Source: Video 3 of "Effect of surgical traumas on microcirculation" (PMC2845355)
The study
In 10 patients having lower-limb flap surgery, the authors raised a thin, transparent extension of the deep fascia, still attached to the flap, mounted it on a glass slide under natural tension with corner stitches, and watched live microcirculation while applying one of three common surgical manoeuvres: diathermy current, crushing with forceps, or clamping the pedicle.

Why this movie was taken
By its number and the text, it belongs to the forceps test, in which the two prongs of a microforceps are brought together on either side of a vessel and pressed. No label in the frames names the treatment, so a mix-up with a diathermy movie cannot be ruled out. The tissue is living human deep fascia with its small vessels (arterioles, capillaries, venules), seen through a 10x lens at x160 magnification. No stain or fluorescent marker is described. Single view; the printed text is only an author's name. No clock, scale bar or frame interval is given.

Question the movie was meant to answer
What happens to the vessels, the blood in them and the surrounding tissue when forceps pressure is applied?

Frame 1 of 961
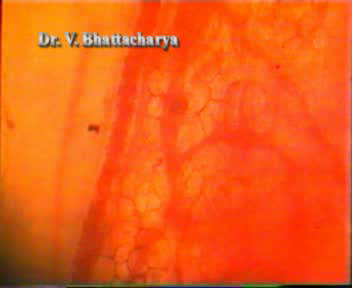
The fascial microcirculation is still intact here: continuous columns of blood fill its vessels. With no stain, the contrast comes mainly from haemoglobin, so a vessel is visible because of the red cells inside it. A wide, straight vessel runs along the edge of a clearer strip of fascia, with a fainter, narrower one roughly parallel to it; they may be a venule and its arteriole, but one still cannot show flow direction. Deeper in the tissue, another trunk gives off a curving side branch. Around these trunks, clusters of rounded, closely packed units look like fat cells, and the fine dark lines between them are probably capillaries threading the lobules, as is usual in fat.

Normally arterioles set the inflow through smooth-muscle tone, capillaries exchange oxygen and solutes across a single endothelial layer, and low-pressure venules drain them. Forceps pressure should test how well these thin walls keep their lumen open and their blood contained. The large vessel has smooth, continuous edges, with no evident break, pinched segment or local leak. The dense, diffuse haemoglobin signal beside the branching trunk could be thicker or out-of-focus vascular tissue, or blood already leaked during dissection. No prongs are identifiable, so I take this as the probable pre-compression state.

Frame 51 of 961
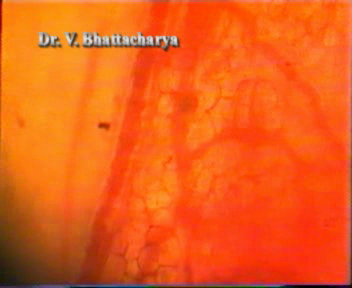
The microcirculation is still uncompressed and the marginal vessel is actively perfused. Its blood column is finely uneven, and the paler gaps, probably plasma between packed red cells, slide steadily along both margins of the lumen toward the vessel's shaded end. They cover about one vessel width every 8 to 14 frames. The arching vessel farthest from the clear strip also carries moving blood, in the opposite direction. Such countercurrent pairs often mean arteriole and venule, but which is which stays a guess. No movement can be resolved in the faint narrow neighbour, the branching trunk or the capillary lines, so their flow is unknown.

Marginal vessel, branching trunk and fat lobules also shift together as one sheet, keeping spacing and calibre. A forceps bite should pinch one segment, so this is more likely the slide or limb moving. No pallor and no spreading haemoglobin suggest a leak. The side branch and arching vessel stand out better, most likely through focus. The persistent round, dense spot on the trunk is possibly a vessel turning into depth, where light crosses more blood.

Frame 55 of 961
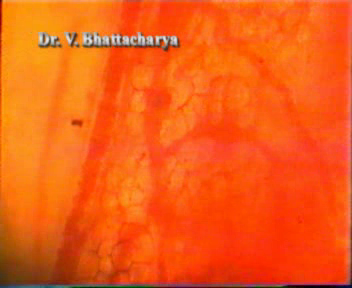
The microcirculation has not visibly responded to anything yet: its vessels stay filled, and the fascia is carried sideways as one sheet within a few frames. The marginal vessel, its fainter parallel neighbour, the branching trunk and the fat lobules travel almost equally and keep their calibres and spacing. This uniform shift favours movement of the slide or limb; a forceps bite would more likely indent one segment, empty its lumen and drag nearby fat lobules toward it.

The marginal vessel's blood column still shows no gap in filling, and no haemoglobin is spreading into the clear fascia beside it, so its wall is probably still containing the blood. The fine unevenness of the column persists, and four frames are too few to judge any change in the flow just described. The vessel's darker lower stretch lies near the shaded corner of the field, so I would not read it as deoxygenated or stagnant blood. The dense spot on the trunk looks slightly paler, but a small focus change could do that without any drainage.

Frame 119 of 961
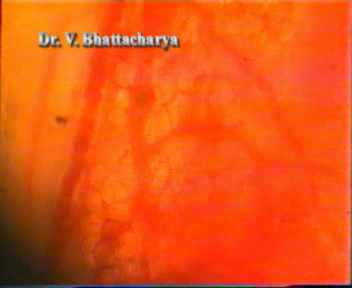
The marginal vessel stays perfused while the whole sheet is jolted. The sheet nearly holds still, is displaced abruptly, then swings most of the way back. Through this the pale gaps in the marginal vessel keep sliding toward its shaded end and the far arching vessel keeps carrying blood the other way. The marginal stream slows by about two fifths around the jolt, from roughly one vessel width in 8 frames to one in 14, without stopping. Brief stretch or a change in driving pressure could do this, but speed also varied earlier without any jolt, so no response is proven.

Marginal vessel, trunk and fat lobules keep their spacing, so nothing is pinched locally; elastic recoil of fascia under tension could explain the return, as could a nudged slide. No instrument is in view. Darkness deepens over the lower marginal vessel and nearby fat, crossing vessel, fat and clear fascia alike, which fits uneven illumination better than haemorrhage.

The marginal vessel looks slightly narrower and more uneven, but defocus softens its edges and capillary lines, so constriction or capillary emptying cannot be claimed.

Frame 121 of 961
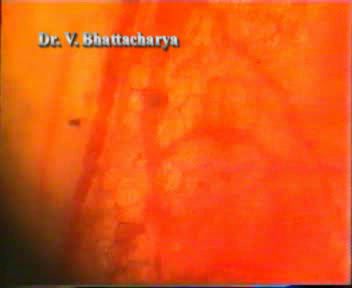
The vessels remain filled and the fascia continues its return swing within two frames, coming nearly back to where it lay before the jolt. Marginal vessel, its faint parallel neighbour, branching trunk with its dense spot, and far arching vessel all move by nearly the same amount, so the sheet is probably recoiling or the slide is moving. Such a jump is mechanical; smooth-muscle constriction would narrow individual vessels, usually more slowly, without transporting the fat lobules alongside.

The marginal vessel's visible column is unbroken and has not narrowed further, which weakens any hint of constriction. Its pale gaps keep the positions expected of blood still moving toward the shaded end, so the jolt has not stopped perfusion. The shade over its lower stretch spreads a little, still crossing walls without an edge; uneven light explains this better than escaping blood.

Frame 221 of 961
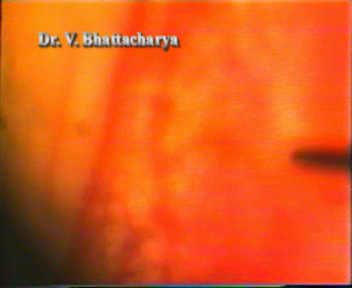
The fascia meets, or is about to meet, an instrument while its larger vessels are still perfused. A dark, tapered tip enters blurred from the side of the far arching vessel, withdraws partly, then advances next to that vessel's course. Until defocus sets in, pale gaps stream along the marginal vessel toward its shaded end at about one vessel width in 9 frames, no slower than before, and the far vessel's blood runs the opposite way somewhat faster. This is a good untreated baseline: merely bringing the tip into view stops nothing in the marginal vessel. Once the tip crosses the far vessel, its flow can no longer be judged.

In the last frames vessels and fat lobules blur together across the sheet. The tip is probably pressing the tensioned fascia out of the focal plane, though refocusing on the tool would look similar. A paler band appears beside the tip; pressure may be squeezing blood from thin-walled vessels there, but a fold or reflected light is equally possible. Closure cannot be claimed, and no leak is evident. Only one tip shows, so closed forceps, one prong or a diathermy probe all remain possible.

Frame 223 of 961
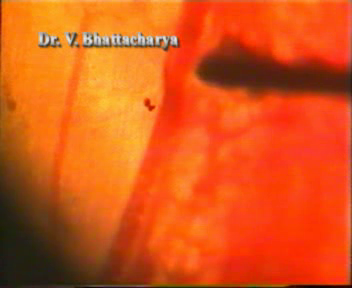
The vessels still hold blood, with the instrument tip now lying just beside the wide marginal vessel. The tissue and tip change too much in two frames for one continuous movement: the fat lobules no longer match, and the marginal vessel lies about twice as far from its narrower neighbour. A cut in the footage, perhaps to another stretch of the same vessels, is more likely than sudden stretching, so whatever the tip did in between is unseen.

The marginal vessel's wall bends slightly opposite the tip and a denser patch fills the lumen there, yet its column is not interrupted. A filled column need not be a flowing one, and two frames cannot show which. A small, dense, two-lobed speck sits in the clear fascia just outside that bend; a similar speck lay farther out in the strip before the cut, so it may be an old structure or debris rather than newly leaked red cells.

The single tip has a ragged outline, perhaps adherent tissue or clot. No second prong is visible, so a diathermy probe remains a real alternative.

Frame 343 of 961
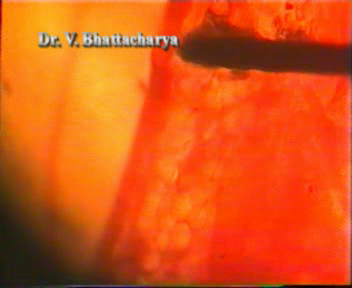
The marginal vessel has lost its forward flow although it stays full. In the stretch beyond the tip, the pale gaps in its column now drift slowly back toward the instrument, about one vessel width in 60 to 80 frames, against one in roughly 9 forward before the cut. The neighbouring fat cells show no such drift, so the blood itself is creeping. Blood that earlier came past this end has probably been blocked beside the tip, by pressure or by injury. Residual pressure farther along, or blood draining toward a breach, could then push it backward. The blockage itself happened out of sight, and a different stretch of vessel remains possible.

Nearer the tip the column is denser and featureless, as packed red cells might be. No haemoglobin spreads into the clear fascia. The speck keeps its size while in focus, which argues against a leak there.

After a brief blur, the fat cells around the instrument become crisp while the narrow vessel softens. The ragged outline resolves as a fairly straight shaft with fragments beside it. Crinkled fat with small blood-dense spots may be crushed or heated tissue, but focus may simply have revealed earlier damage.

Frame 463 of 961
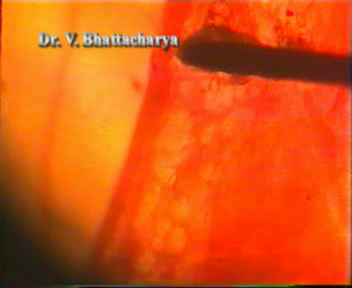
The marginal vessel remains full but nearly stagnant beside the tip. Its pale gaps go on creeping back toward the instrument until about frame 421, at roughly one-eighth of the earlier forward speed. After a spell of blur no movement at all can be detected, although the wall is just as sharp. The backward drift has therefore probably died away, as expected once pressures on either side of a block even out, or the gaps have left this stretch. Calibre hardly changes, so fullness alone would have hidden the loss of flow.

The fat lobules, vessel wall and speck sharpen together, blur, then partly recover, so focus explains most other changes. When best resolved, the vessel's lower stretch shows a pale streak between denser strips, possibly two channels side by side. The denser patch at the bend persists without growing; with blood standing still beside it, packed red cells become more likely, though clot is unproven.

The shaft keeps a firm edge when the fat is most blurred, so much of it lies at another depth. The blood-dense spots beyond it have not enlarged, which argues against continuing haemorrhage.

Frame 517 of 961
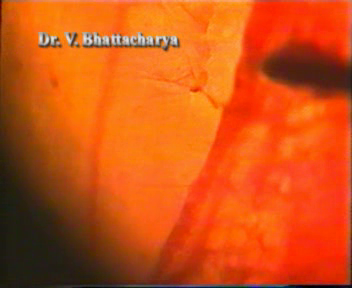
The fascia is now probably being stretched as the instrument draws the marginal vessel away from its narrower neighbour. Beyond the drift of the whole sheet, tip and vessel shift together through a blurred phase, and the clear strip widens by about two fifths, mostly between frames 475 and 493. Once focus returns, it does not spring back.

At the speck's former site, fine lines converge on a small knot, a short strand reaches the vessel wall, and pale pleats lie beside it. Collagen fibres and thin sheaths tethered to the vessel would pucker this way under local traction, although refocusing could have revealed existing folds. A knot of fibres or a kinked tiny vessel now fits the speck better than clumped red cells.

Forward flow does not return. In the refocused frames the pale gaps beyond the tip again creep back toward it, roughly twice as fast as before the pull; stretching may be drawing blood along the blocked vessel, though tissue distortion makes that speed uncertain. A denser patch persists at the bend, the column is unbroken, and no haemoglobin spreads outside, so the wall appears to tolerate the pull.

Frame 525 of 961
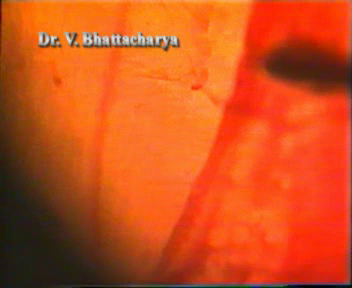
The marginal vessel still contains its blood, and this brief interval brings no new vascular response; the column beyond the tip shows no return of forward flow. The fascia swings sideways and comes most of the way back; afterwards the narrow vessel lies only a few percent closer to the marginal one, too little to separate slight loss of tension from a change of focus.

The tip ends marginally farther from the vessel wall, yet the wall does not follow. That weakens my view that the instrument was drawing the vessel along; pull on the whole sheet or parallax could explain the wider strip just as well.

The narrow vessel becomes clearer while the tip and fat lobules soften, so the fading fibres and pleats around the knot may be defocusing or slackening. The knot and its strand to the wall remain, as expected of a tether. The dense patch at the bend persists beside them without spreading, so it gives no sign of active bleeding; stagnant, packed red cells remain its likeliest content.

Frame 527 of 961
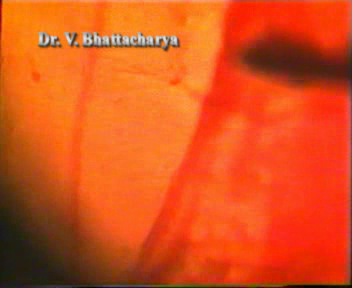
The vessels stay filled, and the fascia is again carried as one sheet without a visible vascular response. The narrow vessel, the fibre knot, the marginal vessel's wall and a small dense spot beyond the narrow vessel all shift by nearly the same amount in two frames. If the instrument were pulling locally, tissue near it should move more than tissue far away and the clear strip would stretch or pucker; its width barely changes. The tip travels with the sheet, going only slightly farther, so movement of the whole view, or an instrument already resting on the fascia, fits better than a fresh bite.

The marginal vessel's column remains unbroken. The dense patch at its bend looks fainter, but the knot and strand soften too, so defocus is likelier than packed cells washing away. The narrow vessel can be followed into the dark corner, whose shading does not travel with the tissue; this supports uneven illumination rather than leaked blood. Two frames are too few to tell whether the marginal column is creeping or still.

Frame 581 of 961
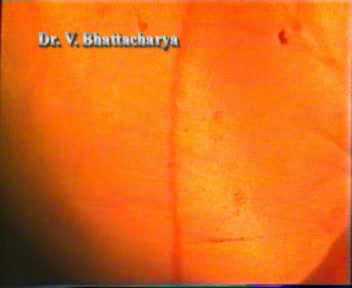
The fascia is now probably under real traction: the marginal vessel moves much farther than its narrow neighbour, and the clear strip between them opens widely. After a defocused spell, tip and marginal vessel shift away together, the tip leaves view, and the marginal vessel keeps retreating while the narrow one briefly barely moves. Collagen sheets stretch unevenly like this when pulled at one side. This revives the traction reading I had weakened, although a change of viewpoint along these non-parallel vessels could mimic part of it.

In regained focus, a dense two-lobed spot with fine strands beyond it is probably the earlier knot, because its spacing from the spot across the narrow vessel is almost unchanged. If so, most stretch lies between knot and marginal vessel.

The narrow vessel keeps a continuous, slightly kinked column, so tension has not visibly emptied it. Faint flecks and a fine line nearby could be tiny leaks, capillaries or fibres revealed by focus. The marginal vessel is mostly out of view, so its response is unknown.

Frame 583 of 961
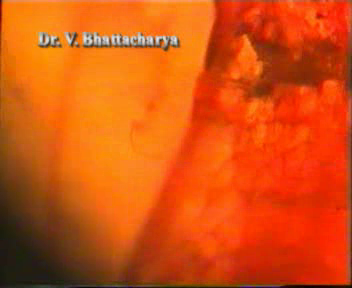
The marginal vessel now lies beside a dark, torn-looking patch in the fat and may be injured at that level. Everything changes within two frames: the clear strip is far narrower, and the dense two-lobed spot cannot be found. Elastic recoil could narrow the strip, but a cut or a jump to another stretch fits better, so whatever made the patch is unseen. The jump also removes any continuous match between this strip and the one just stretched.

Level with the patch, the marginal vessel's edge steps, and a dense dark column ends abruptly before blood of ordinary density. If this is the vessel followed so far, the dense side is the one from which blood originally arrived; red cells packed against an obstruction would look like this, though overlying tissue or coagulated wall could too. Mottled dark material flanks a pale wedge of tissue: clotted, crushed or charred tissue is likelier than an instrument, because no shaft edge can be made out, although the material runs to the edge of view. Haemoglobin signal is strong among the fat lobules, but none spreads into the clear fascia, so bleeding is unproven.

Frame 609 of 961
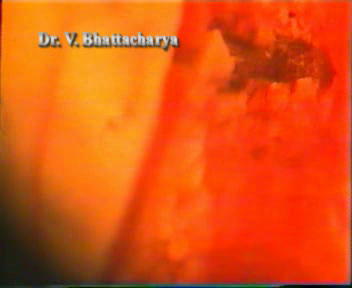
The fascia carries a local injury beside the marginal vessel. As the sheet drifts, the dark material's far end comes into view: a rounded, mottled margin surrounded by blood-rich fat, with no shaft continuing beyond it. It moves almost in step with the vessel and lobules, as clotted blood with crushed or heat-coagulated tissue would. Its char-like look keeps a diathermy mix-up plausible, but the injury itself was not seen.

The marginal vessel shows no returning flow: no pale gaps stream along the visible stretch below the lesion, although comparable blur did not hide them before treatment. So short a view could still miss a very slow creep. The vessel keeps its abrupt change from a dense block to ordinary blood level with the lesion. The dense stretch looks shorter, but the vessel softens as focus shifts to the lesion, so shortening is uncertain. A plug of packed red cells, thrombus or coagulated wall would all look like this. The dark patch does not enlarge and no blood spreads into the clear fascia, arguing against ongoing haemorrhage. Faint dark spots emerging in the fat are probably revealed by focus.

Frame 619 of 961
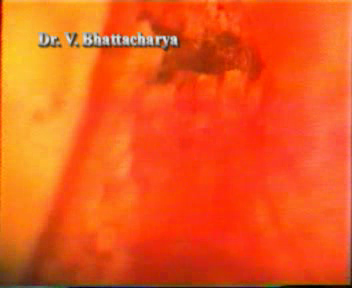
The injury beside the marginal vessel is an established local lesion within the fascia, with no sign of growth. The sheet drifts steadily, and the dark patch, marginal vessel and fibre knot move together almost equally. Blood-rich fat now shows well beyond the patch's far margin and no shaft continues, supporting clotted, crushed or heat-coagulated tissue over an instrument.

Strong haemoglobin signal surrounds the patch and fades into paler tissue newly brought into view. That could be congested vessels, blood leaked into fat, or simply thicker tissue; no advancing edge supports active bleeding. The marginal vessel keeps a continuous column, but its dense block falls partly behind the printed name and focus softens, so I cannot tell whether a plug persists or clears. With the sheet moving and so few frames, flow cannot be judged here either.

The vessel's lower stretch still lies at the edge of the corner shade, so its darkness there need not mean packed or deoxygenated blood.

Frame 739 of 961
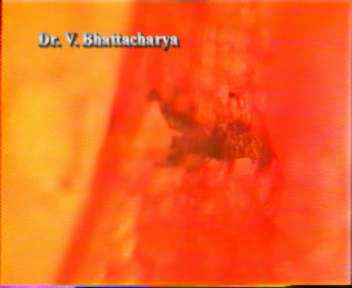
The marginal vessel carries a lasting injury level with the dark lesion, and its blood is now probably static. When focus reaches the vessel its wall is sharper than at any time before treatment, yet no pale gap slides along it on either side of the injury, where blood once visibly streamed. The column is full and even, as expected of red cells standing packed without plasma gaps; a uniform column can also hide very slow movement.

The dense block reappears as the sheet drifts clear of the printed name and ends sharply at a small step in the wall, with blood of ordinary density both above and below it. Packed red cells, thrombus or coagulated wall all fit. Crinkled tissue and a fine dark line lie between the step and the lesion, so one injury may have damaged both. The block softens again only as focus returns to the lesion, which argues against clearance.

The lesion keeps its outline and its pale, torn-looking wedge, and no blood spreads into the clear fascia, so active bleeding remains unlikely. The knot there resolves into dense spots along a thin, curling strand, either a tortuous capillary or a loose fibre.

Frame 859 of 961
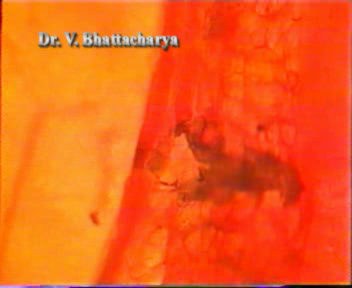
The marginal vessel's injury is stable and its flow has not resumed: a short, dense block stays fixed beside the lesion, and no moving gaps appear in the column above or below it while the wall is in sharp focus. As focus shifts to the vessel and the sheet drifts, the block sharpens at the same step, where the outer wall looks notched. Blood fills the vessel on both sides, so stasis here means a full, motionless-looking vessel rather than an empty one. A plug of packed red cells, early thrombus or coagulated wall all fit; creeping flow too slow to see cannot be excluded.

The lesion's pale wedge now shows sharp, curled edges and is nearly as clear as the bare fascia, suggesting a gap torn or burned through fat. Its mottled dark mass blurs only through defocus. Fat-cell outlines nearby remain recognisable, so the damage looks local. The clear fascia stays free of spreading blood. A second, smaller dark patch enters view farther along the fat, possibly another injury or trapped blood, and faint angled vessels reappear beyond the knot.

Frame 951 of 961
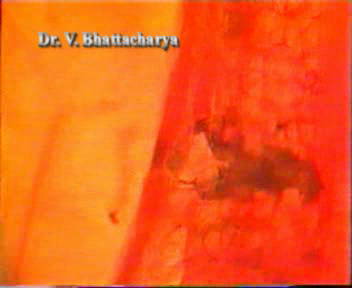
The injured fascia shows no recovery: the lesion and the marginal vessel's dense block persist without growing or clearing, and no flow can be detected in that vessel on either side of the block, through more than 70 nearly still, sharply focused frames. Before treatment, half that time showed obvious streaming. Later the tissue shifts; lesion, block, fibre knot and narrow vessel all move almost equally, so this is movement of the sheet or the view, not traction on one vessel. The step beside the block and the wedge's edges soften after the shift, as does the nearby fat, so defocus explains this better than repair.

In other vessels, crushing or heating can strip endothelium and expose collagen, to which platelets stick. A thrombus fed by flowing blood would be expected to change size; a block that neither grows nor sheds, in a full vessel without visible flow, better suits a completed plug, coagulated wall or packed red cells. The marginal and narrow vessels still hold blood, and none spreads into the clear fascia. The damage looks local and not actively bleeding. Forceps rather than diathermy as the cause is unproven.

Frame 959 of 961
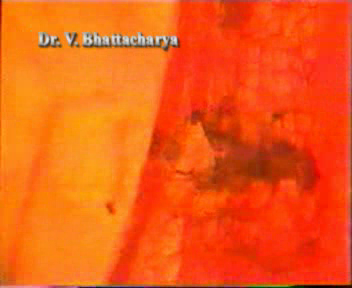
The injured fascia gives no further visible response: the lesion, its torn-looking wedge and the marginal vessel's dense block neither grow nor clear. The sheet swings one way and back within a few frames, slightly past its start, with lesion, block, fibre knot and narrow vessel keeping their spacing. Edge shading enters and withdraws with this swing, so here a jolt to the camera or view is more likely than tissue recoil, and my statement that the shade never travels with the tissue does not hold for this stretch.

The block looks a little paler in the last moments, but only as image detail coarsens, so I would not call it dissolving. The marginal and narrow vessels stay filled, and no blood spreads into the clear fascia. The injury therefore looks local and contained, probably coagulated or crushed tissue beside a plug or damaged wall. The shaking view is too brief to test flow again, so nothing here contradicts the stasis seen just before. Whether forceps or heat caused it remains unproven.

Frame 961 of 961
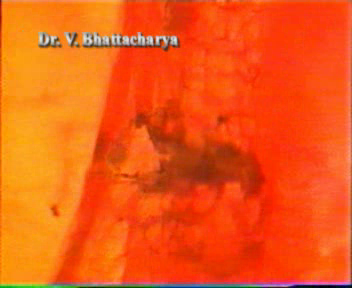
The injured fascia ends the movie with no visible vascular response: the whole sheet jumps sideways between the last two views. Lesion, marginal vessel and fibre knot shift almost equally without stretching the clear strip, so this is a nudged slide or view rather than traction or a new bite.

Fine detail returns, and the dense block is as dark as before, confirming that its late pallor was not dissolution. It resolves into two adjoining parts: one at the vessel's outer wall, and a rounded one at its fat-side edge. A single plug is therefore too simple; the rounded part could be blood trapped in or just outside the wall, or coagulated tissue.

Fat lobules outlined by fine, probably capillary, lines persist close to the lesion, supporting local damage. The marginal vessel keeps blood on both sides of the block, and none spreads into the clear fascia. A last still view cannot show flow, so the vessel is left full, with the earlier absence of movement unanswered. The narrow vessel has mostly left view. The cause of the injury remains unproven.

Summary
Human deep fascia contains arterioles, capillaries and venules (PMC3010771); red-cell haemoglobin makes its vessels visible here. Only frame numbers give time. In frames 1-217 the wide marginal vessel is perfused: pale gaps in its blood column stream toward its shaded end, one vessel width every 8 to 14 frames, while the far arching vessel carries blood the opposite way. A single tip appears by frame 191 without stopping the marginal stream. After a cut at frame 223, the tip lies beside the marginal vessel and forward flow is gone: the column creeps back toward the instrument at about one-eighth of the earlier speed (frames 225-421), then no movement is detected (437-463). The clear strip widens by about two fifths around frames 475-493, probably under traction, while backward creep reappears (495-525), and it widens much further by 575.

After another jump at frame 583, a dark lesion lies in the fat beside a dense block in or against the marginal vessel's wall. The vessel stays full, but no streaming is detected in its visible stretches in frames 585-607, or on either side of the block in 681-699, 741-797, 829-871 and 873-947. Through frame 961 the lesion neither grows nor visibly bleeds.

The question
Largely, with gaps. Blood flow in the treated vessel goes from brisk and forward, to slow and reversed, to undetectable, while the vessel remains filled and shows no clear overall narrowing. The tissue is left with disrupted fat, a pale gap, a dark mass of probably clotted or coagulated tissue, and a two-part dense block at the vessel (clearest at 961). No haemoglobin spreads into the clear fascia; leakage into the blood-rich fat cannot be excluded. Nearby fat lobules remain recognisable. The moment of injury is never shown: flow was already lost in the first frames after the cut at 223, so the instrument probably blocked the vessel between shots. That the stretch is the same one is likely, not proven. Very slow flow in a uniform column could be missed, and thrombosis is unproven. Two prongs never show, and the char-like lesion leaves diathermy possible.

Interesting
1. Blood in the marginal vessel reversed before it stopped. A block beside the tip would remove the driving pressure, letting pressure from farther along, drainage into a breach, or stretch of the tissue pull blood back. High confidence in the reversal, low in its cause. Continuous recording through the injury, with pressure and red-cell tracking in side branches, would tell.

2. Filling did not reveal perfusion: the vessel looked full and of normal calibre while flow was absent. In surgery a red, filled vessel could likewise be static. Moderate confidence. Comparing surgeons' visual judgement with laser speckle flow in the same vessels would test it.

3. The lesion is much darker than blood in intact vessels. Heating oxygenated haemoglobin broadly raises its near-infrared absorption as its iron oxidises (PMC13559164), although thick clot also absorbs strongly. No gas bubbles appear here, unlike around a similar single probe in another movie of this study, but the decisive interval is missing. Low confidence in heat. Spectral imaging plus histology of matched crush and diathermy lesions would separate these.

